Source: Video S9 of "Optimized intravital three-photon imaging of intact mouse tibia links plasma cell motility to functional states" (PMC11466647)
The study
The authors use a high pulse-energy 1650 nm laser with adjustable repetition rate to image through the cortical bone of the intact tibia into the marrow of living, anaesthetised mice, and to follow cells there over time.

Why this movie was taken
To film tissue over time without any label. The only signal is third harmonic generation (THG, green), a three-photon scattering process that arises where refractive index changes, for example at lipid bilayers of cell and organelle membranes; it is not a fluorescent reporter. The mouse strain is not stated for this movie. After a title card there is one panel, a 3D view of a 400 × 400 × 30 µm volume (518 × 518 × 11 voxels), excited at 1650 nm, 4 MHz, every 120 s over 120 min. The focus was moved from bone cortex into bone marrow during the recording. A clock (h:min:s) is at top right; the printed scale bar is 50 µm (the paper's legend says 100 µm).

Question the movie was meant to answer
What can be seen over time in the THG signal of bone cortex and of bone marrow, and how do the two tissues compare?

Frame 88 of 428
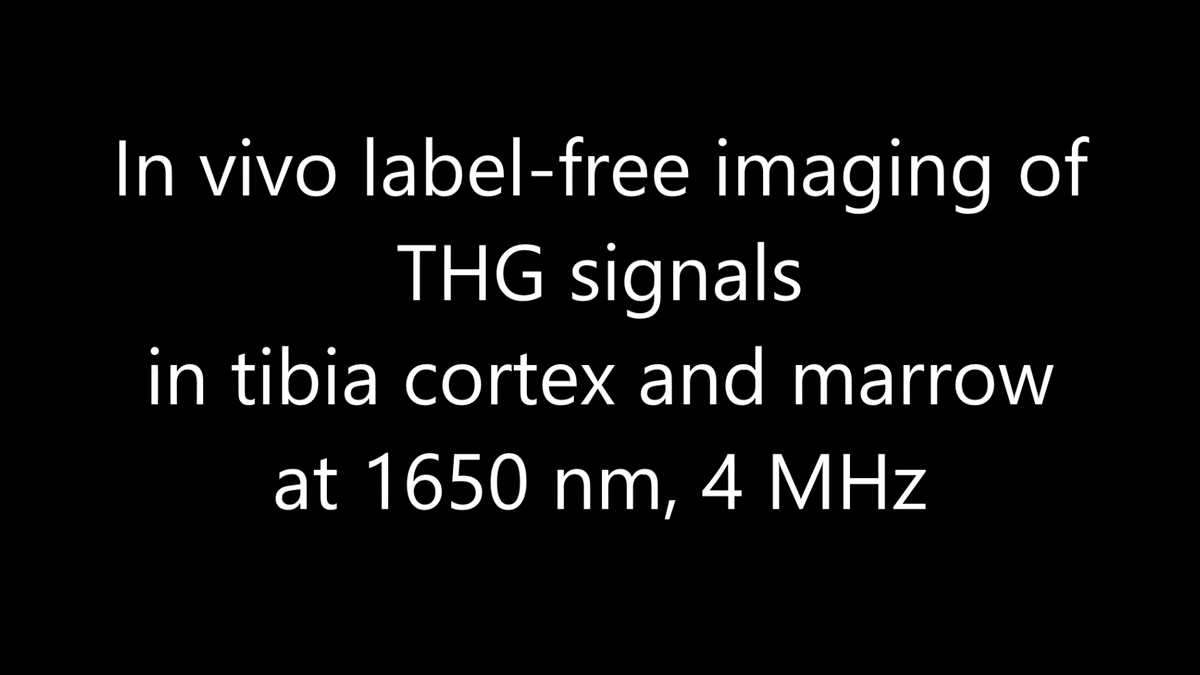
The long-bone wall of the mouse tibia encloses a soft, blood-forming organ. In the cortex, osteocytes sit in lacunae within mineralised collagen and connect through fine processes running in canaliculi; in other work this network senses load and directs remodelling, and its cell bodies stay in place. Vessels cross the cortex to reach the marrow, where thin-walled sinusoids thread between haematopoietic cells, stromal cells and, in variable numbers, adipocytes. Marrow cells are known to mature, migrate and enter the blood within minutes to hours, so the two compartments should differ in motility.

The experiment probes both without a label. THG arises where refractive index changes, so lacunae and canaliculi should stand out against mineral, and membranes, granules or lipid droplets against cytoplasm in marrow. It cannot by itself name a cell type, although granule-rich cells such as granulocytes are probably strong sources. With a volume every 120 s, crawling cells could be followed, but flowing blood cells could not. Because the focus moves from cortex to marrow, that change of scene will be a change of place, not tissue remodelling.

The current frame is only the title card, so it gives no evidence yet about the state of either tissue.

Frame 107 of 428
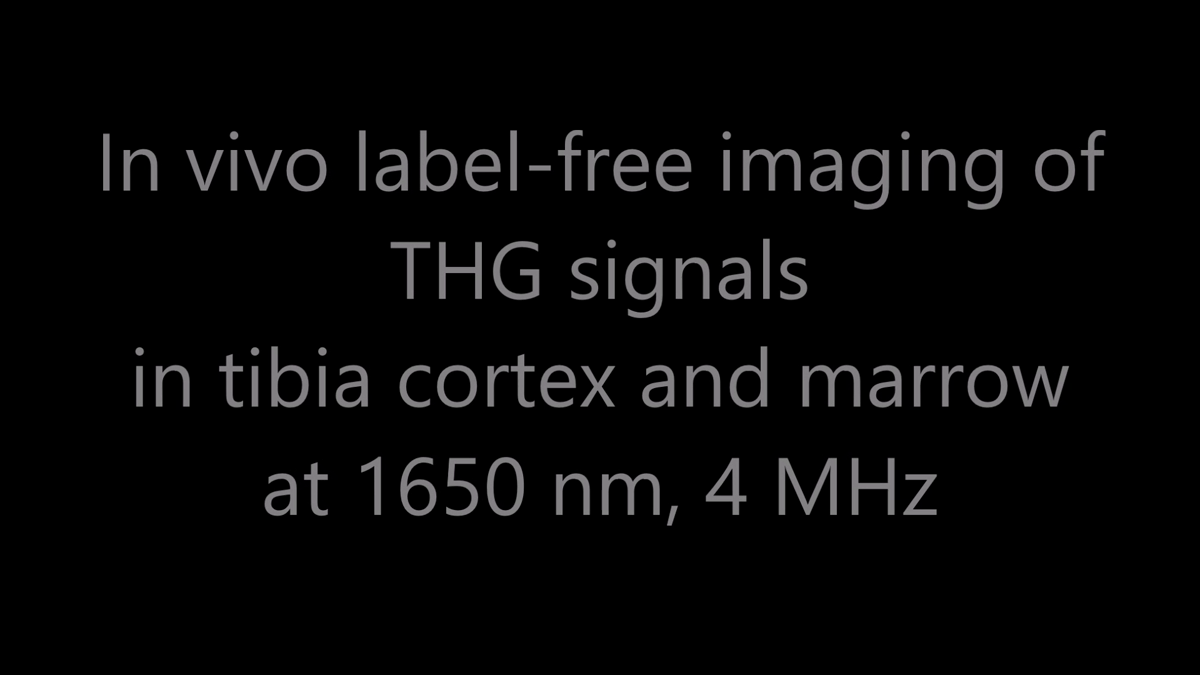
Neither cortex nor marrow has come into view yet: the title card is only fading out, so this interval says nothing about osteocytes, vessels or blood-forming cells, and the expectations set out earlier remain untested.

When tissue appears, the cortex should give the reference for stillness. Osteocytes are locked in mineral, so any shift shared by all their lacunae would probably come from the animal's breathing or slow drift of the bone, whereas a marrow cell that changes place relative to its neighbours would be moving by itself.

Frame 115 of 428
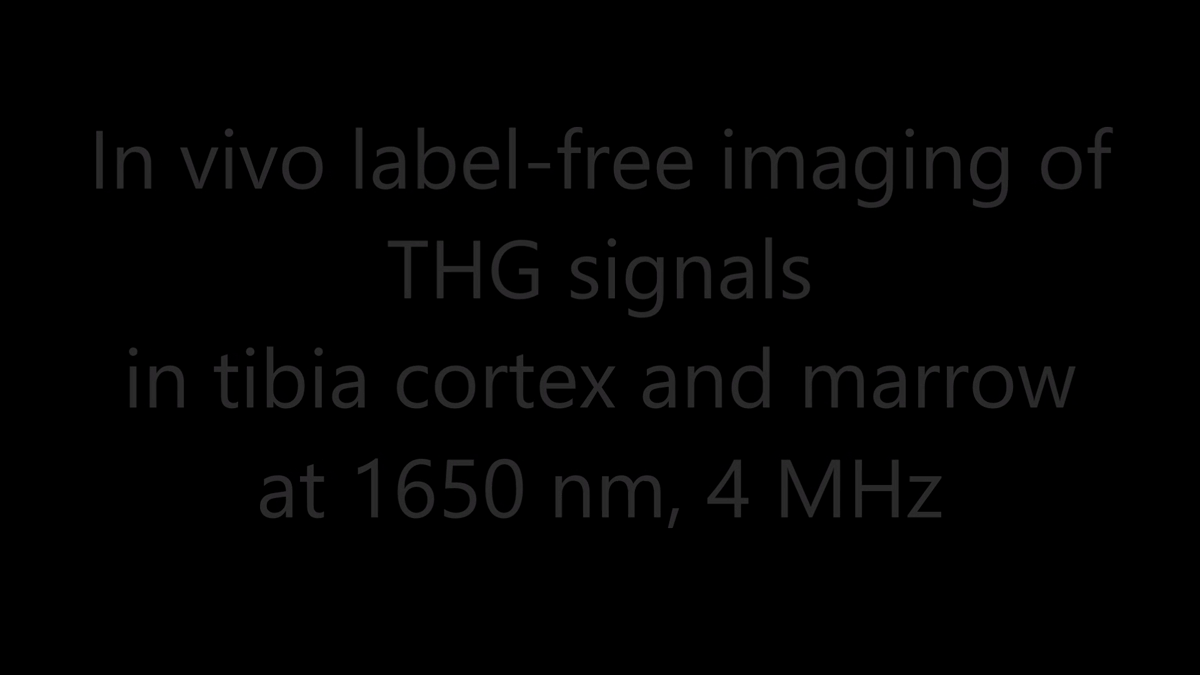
Neither bone cells nor marrow cells have been shown yet; the title card has only faded further, so this interval adds no evidence about how still the cortex is or how motile the marrow is, and the earlier expectations stand untested.

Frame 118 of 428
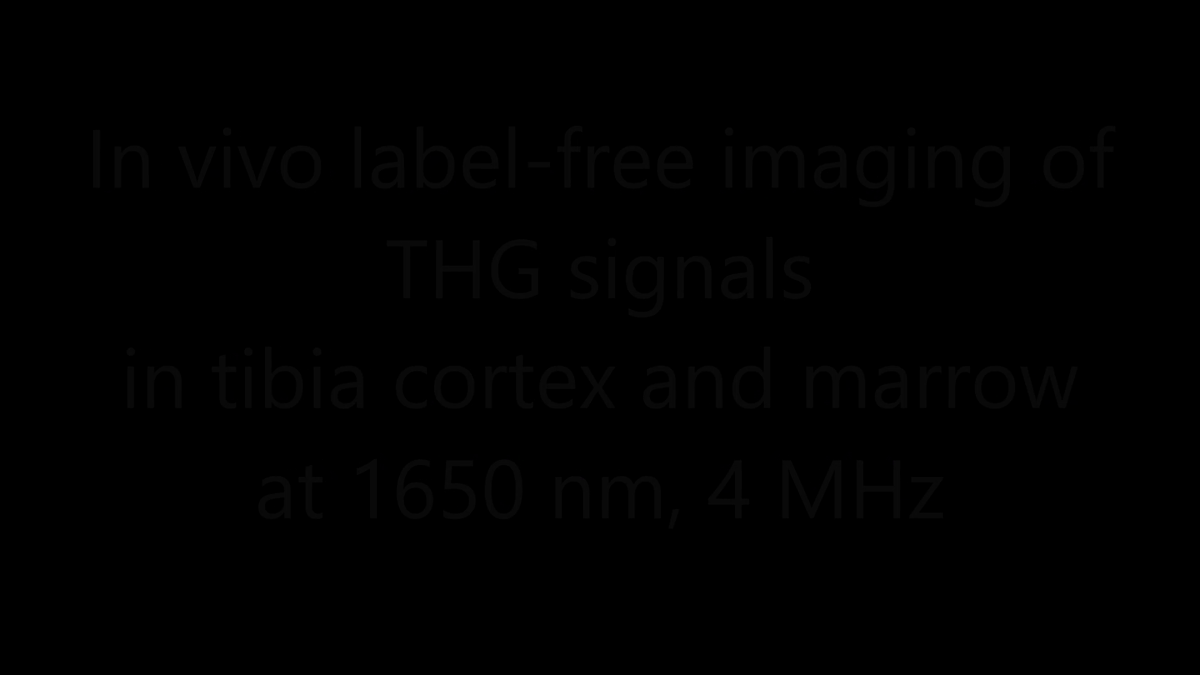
Neither the osteocytes of the cortex nor the cells of the marrow are in view yet: the title card has almost faded to black, and no THG signal from tissue has appeared. This interval therefore says nothing about how either compartment behaves, and the expected contrast between fixed bone cells and motile marrow cells is still untested.

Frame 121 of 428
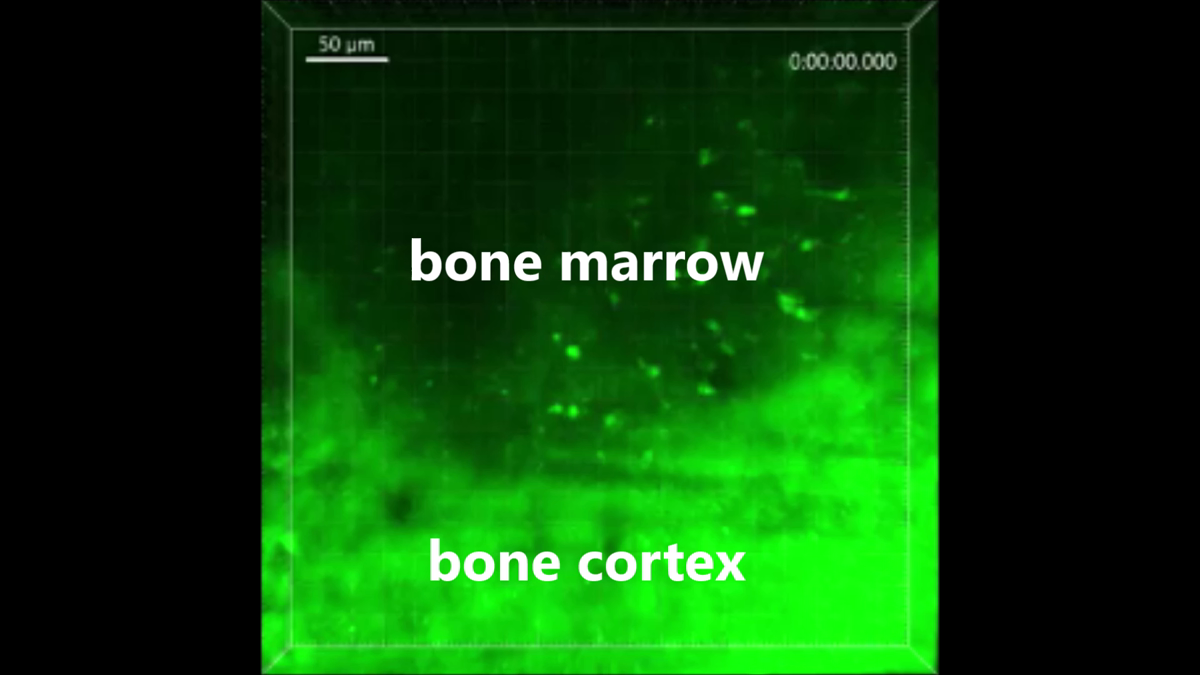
The marrow and its bony wall now appear side by side at time zero, and they scatter very differently. The cortex gives a strong, nearly continuous THG signal. In other work on cortical bone, lacunae and canaliculi are the brightest THG sources and the matrix adds a weaker background (PMC5469828), so this glow is probably both, unresolved. It is so bright, partly saturated, that the osteocyte lacunae I expected to stand out are not clearly separated. Darker streaks along the endosteal border, and one dark gap roughly 15 µm wide, could be vascular canals or uneven bone surface.

The marrow is mostly dark, with scattered bright bodies about 6–12 µm across by the printed bar, which fits the 400 µm field. That is the size of single blood-forming cells. Their strong signal could come from dense granules, as in granulocytes, from the stacked endoplasmic reticulum of antibody-secreting plasma cells, which this study's reporter-mouse imaging links to high THG, or from lipid in macrophages or deposits. Most marrow cells must therefore scatter weakly. Several bright bodies lie close to the endosteum, but one time point cannot show whether they are crawling or resident.

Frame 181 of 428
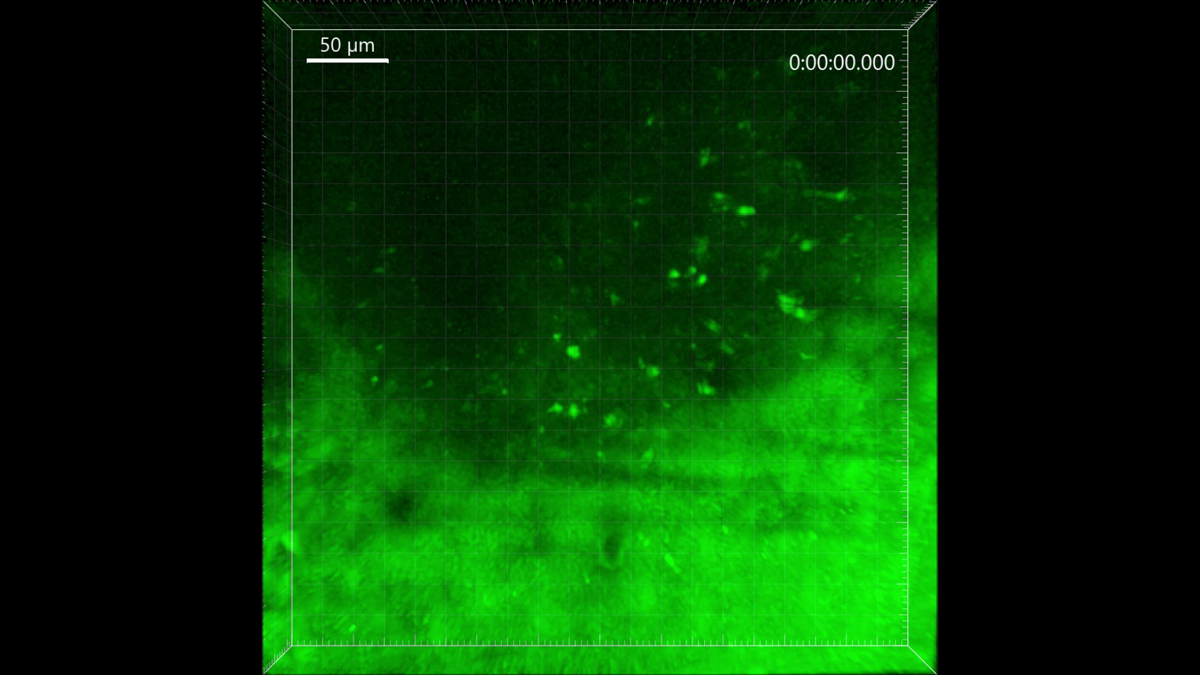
No tissue time has passed: the clock still reads zero and every marrow body keeps its place, so this is the same volume seen more sharply, and it says nothing yet about motility.

The clearer view does refine the anatomy. My earlier note took the cortex as too saturated to resolve lacunae, but away from its brightest side the bone matrix shows fine texture and a few bright spindles, the clearest about 10 µm long. That size and shape fit osteocyte lacunae, where cell membrane and fluid meet mineral, although without a label this is only probable. A dark oval roughly 10 by 20 µm with a brighter rim is more likely a vascular canal cut across, its lumen scattering little.

In the marrow, three compact bodies about 6 µm wide, previously covered by the lettering, lie within 20 µm of each other. They could be neighbouring granule-rich cells or separate lipid-rich parts of one larger cell, such as a macrophage.

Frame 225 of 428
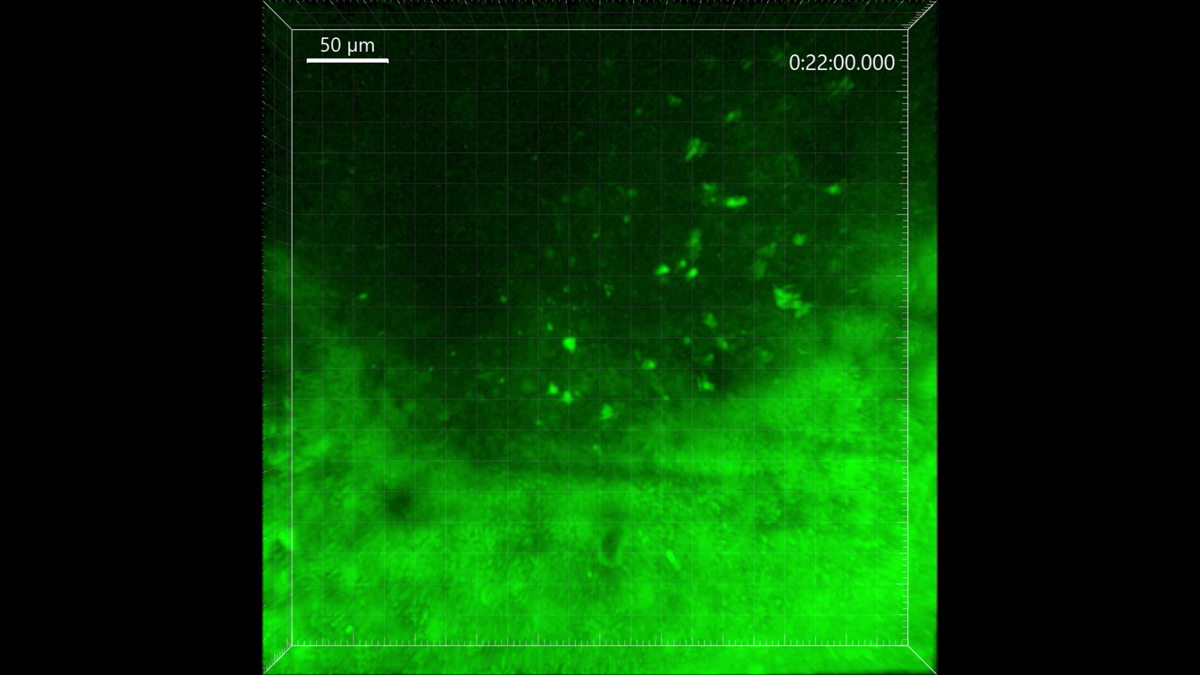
The marrow settles and then creeps against its bony wall during these 22 minutes, while the cortex barely moves. The probable vascular canal and bone spindle stay within about 2 µm, so drift of the whole leg cannot explain the shift. Much of it comes in the first 4 minutes, when most bright marrow bodies move 2–7 µm together; they then creep at well under 0.5 µm/min. By 22 minutes a body against the endosteum has moved about 3 µm, the deeper bodies 7–8 µm and the close pair near the bone 9–12 µm. Motion that neighbours share is probably soft marrow deforming, through pressure, blood volume or relaxation after mounting, although a small focus change could contribute. It is not convincing crawling.

Local differences are smaller. In the close pair, one body gains about 3 µm on its partner, perhaps active movement or cell rotation. A body with a thin 20–25 µm tail becomes compact between 18 and 22 minutes, by retracting a process or leaving the volume. The trio keeps its spacing, consistent with resident cells or deposits. One faint spot beside the large cluster may differ: from 12 to 20 minutes it appears successively nearer the bone, about 33 µm in all, past a bright body that stays put. That could be one cell crawling at about 4 µm/min, but separate faint cells crossing focus would look the same.

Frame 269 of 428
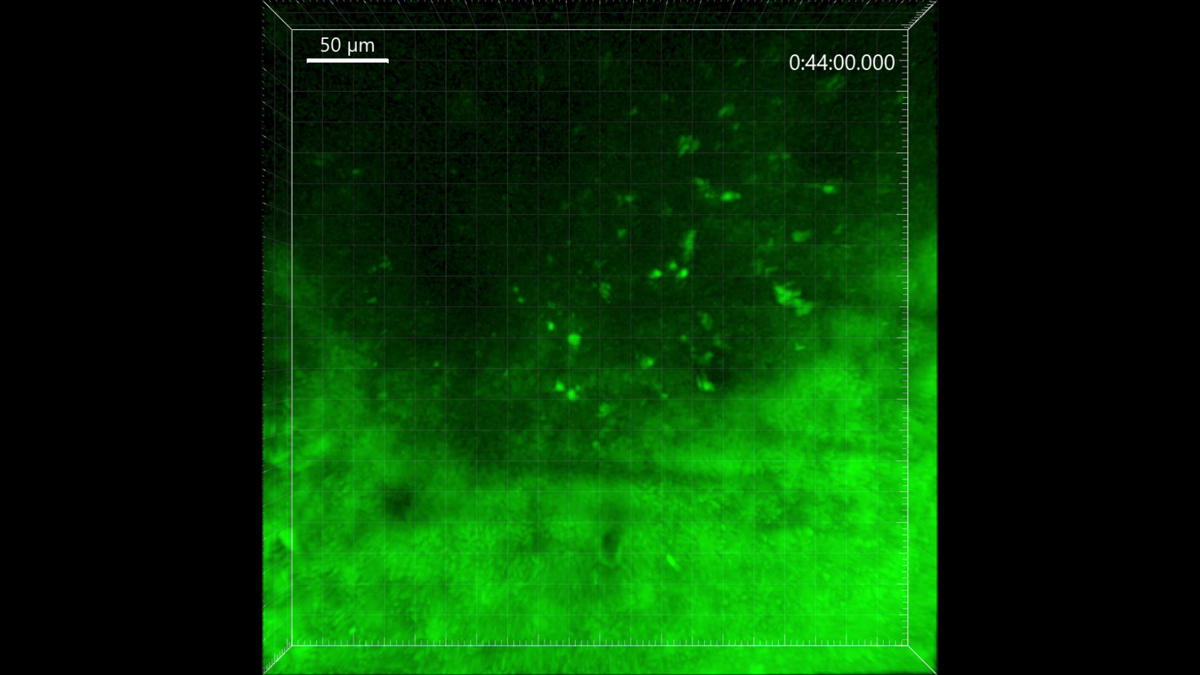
The soft marrow keeps deforming inside rigid bone, and its brightest cells or deposits still do not crawl visibly. The probable canal and spindle in the cortex stay within about 1–2 µm over these 22 minutes, while bodies on opposite sides of the marrow field converge: the trio and deeper bodies beyond it creep about 4–6 µm one way, and the close pair about 4 µm the other, bringing the centres of trio and pair from about 106 to 98 µm apart. So the single shared direction in my last note no longer describes the motion.

Smooth creep at about 0.2–0.3 µm/min that spares the endosteum suggests local compression or swelling, perhaps from changing sinusoid blood volume or pressure; tissue tilting through the focus could contribute. The pair now holds its spacing, which weakens my suggestion of active movement there. The tailed body shows its tail again from 28 to 36 minutes, in the same direction as before, so the tail had probably slipped out of the volume rather than been retracted for good.

Some deeper bodies dim or become patchy, probably by leaving focus, since neighbours stay bright. A faint spot at the endosteum shifts about 25 µm along it between 30 and 38 minutes, a possible slow crawler among resident granule-rich, reticulum-rich or lipid-rich cells.

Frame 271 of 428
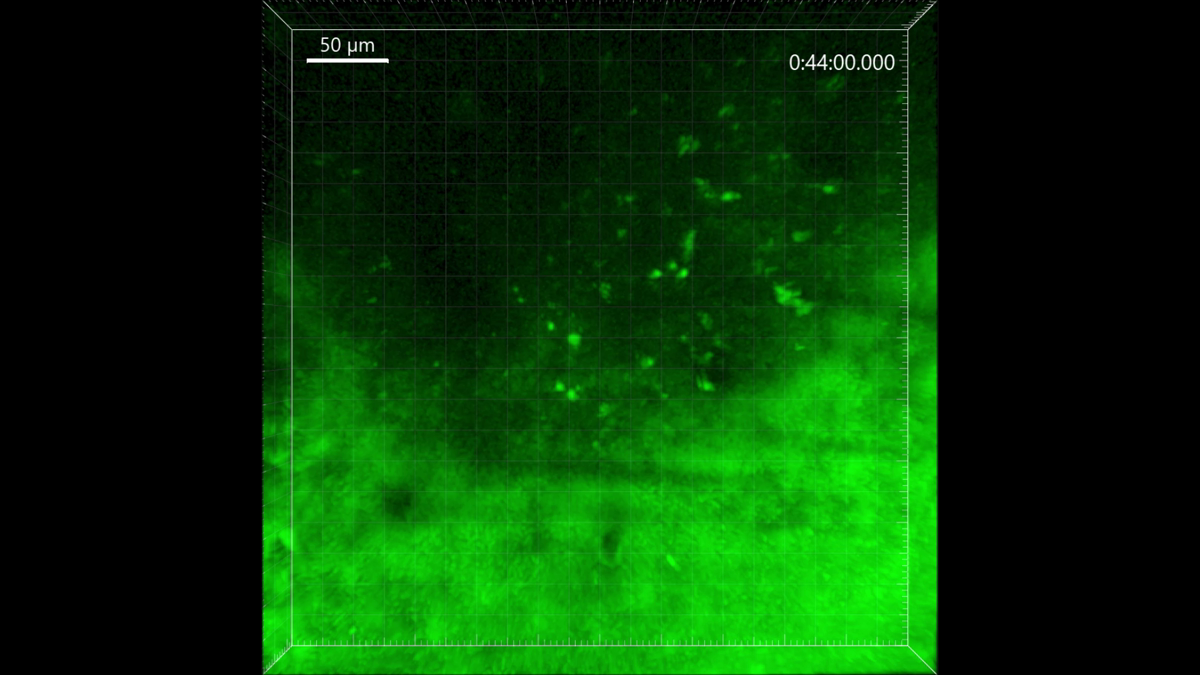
The marrow and cortex have had no time to change: the clock still reads 44 min, and the trio, the close pair, the probable vascular canal and the bone spindle all keep their places. This is the same volume shown again, so it neither supports nor weakens the idea of slow marrow deformation around resident cells or deposits.

The still view does show one marrow feature not described before. Near the endosteum, a few bright bodies sit along one side of a dark patch roughly 15 µm across. The patch could be a sinusoid lumen with granule-rich cells beside it, or an adipocyte, whose uniform lipid interior would scatter little but whose surface should scatter strongly. The lack of a continuous bright rim makes the adipocyte less likely, but without a vessel label neither can be confirmed.

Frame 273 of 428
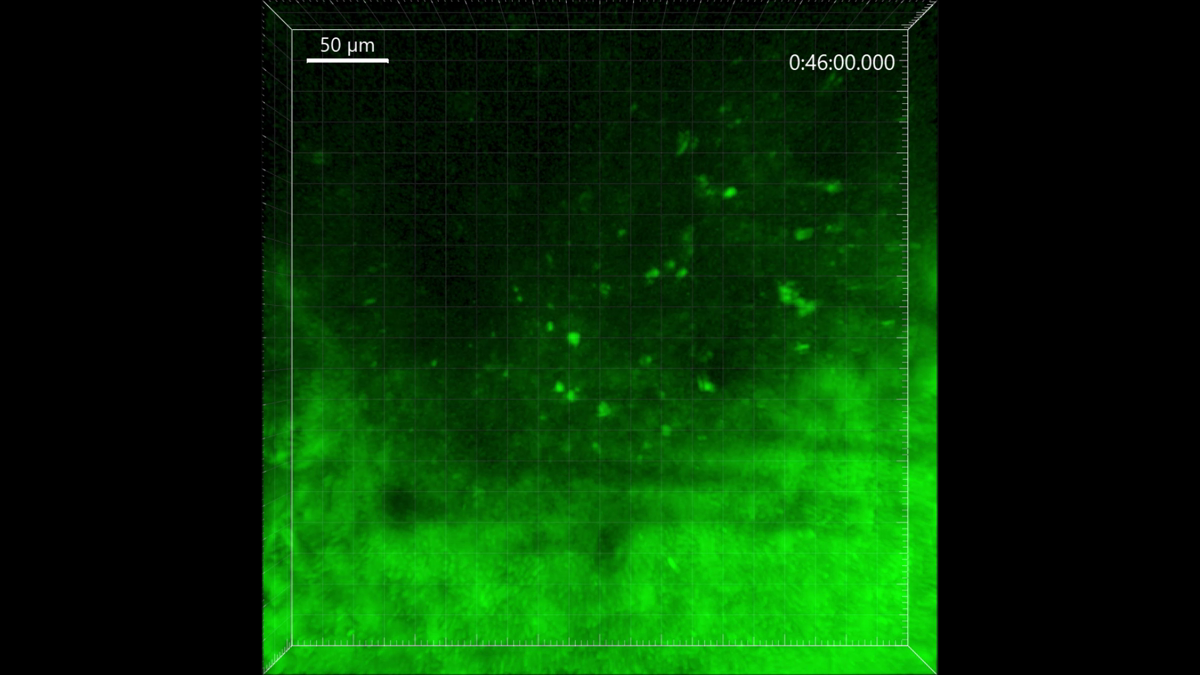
The volume has most likely moved a little deeper between 44 and 46 min, so what changes here is mainly which part of the bone and marrow is sampled. Mineralised matrix cannot remodel in two minutes, yet the cortex darkens along the endosteum and the probable vascular canal loses its sharp oval outline and becomes broader and more diffuse, as a canal running obliquely through bone would at another depth. The probable lacuna keeps its place, so the leg has not slipped sideways.

Marrow bodies switch in and out almost without moving. The trio and the elongated body beside it dim, as do several bodies around the dark patch, while others near the endosteum brighten or appear, with shifts of only about 2 µm. This fits resident cells or deposits stacked at different depths, not arrival or departure by crawling. The dark patch persists as its neighbours fade, so it extends in depth, compatible with a sinusoid but not proof of one.

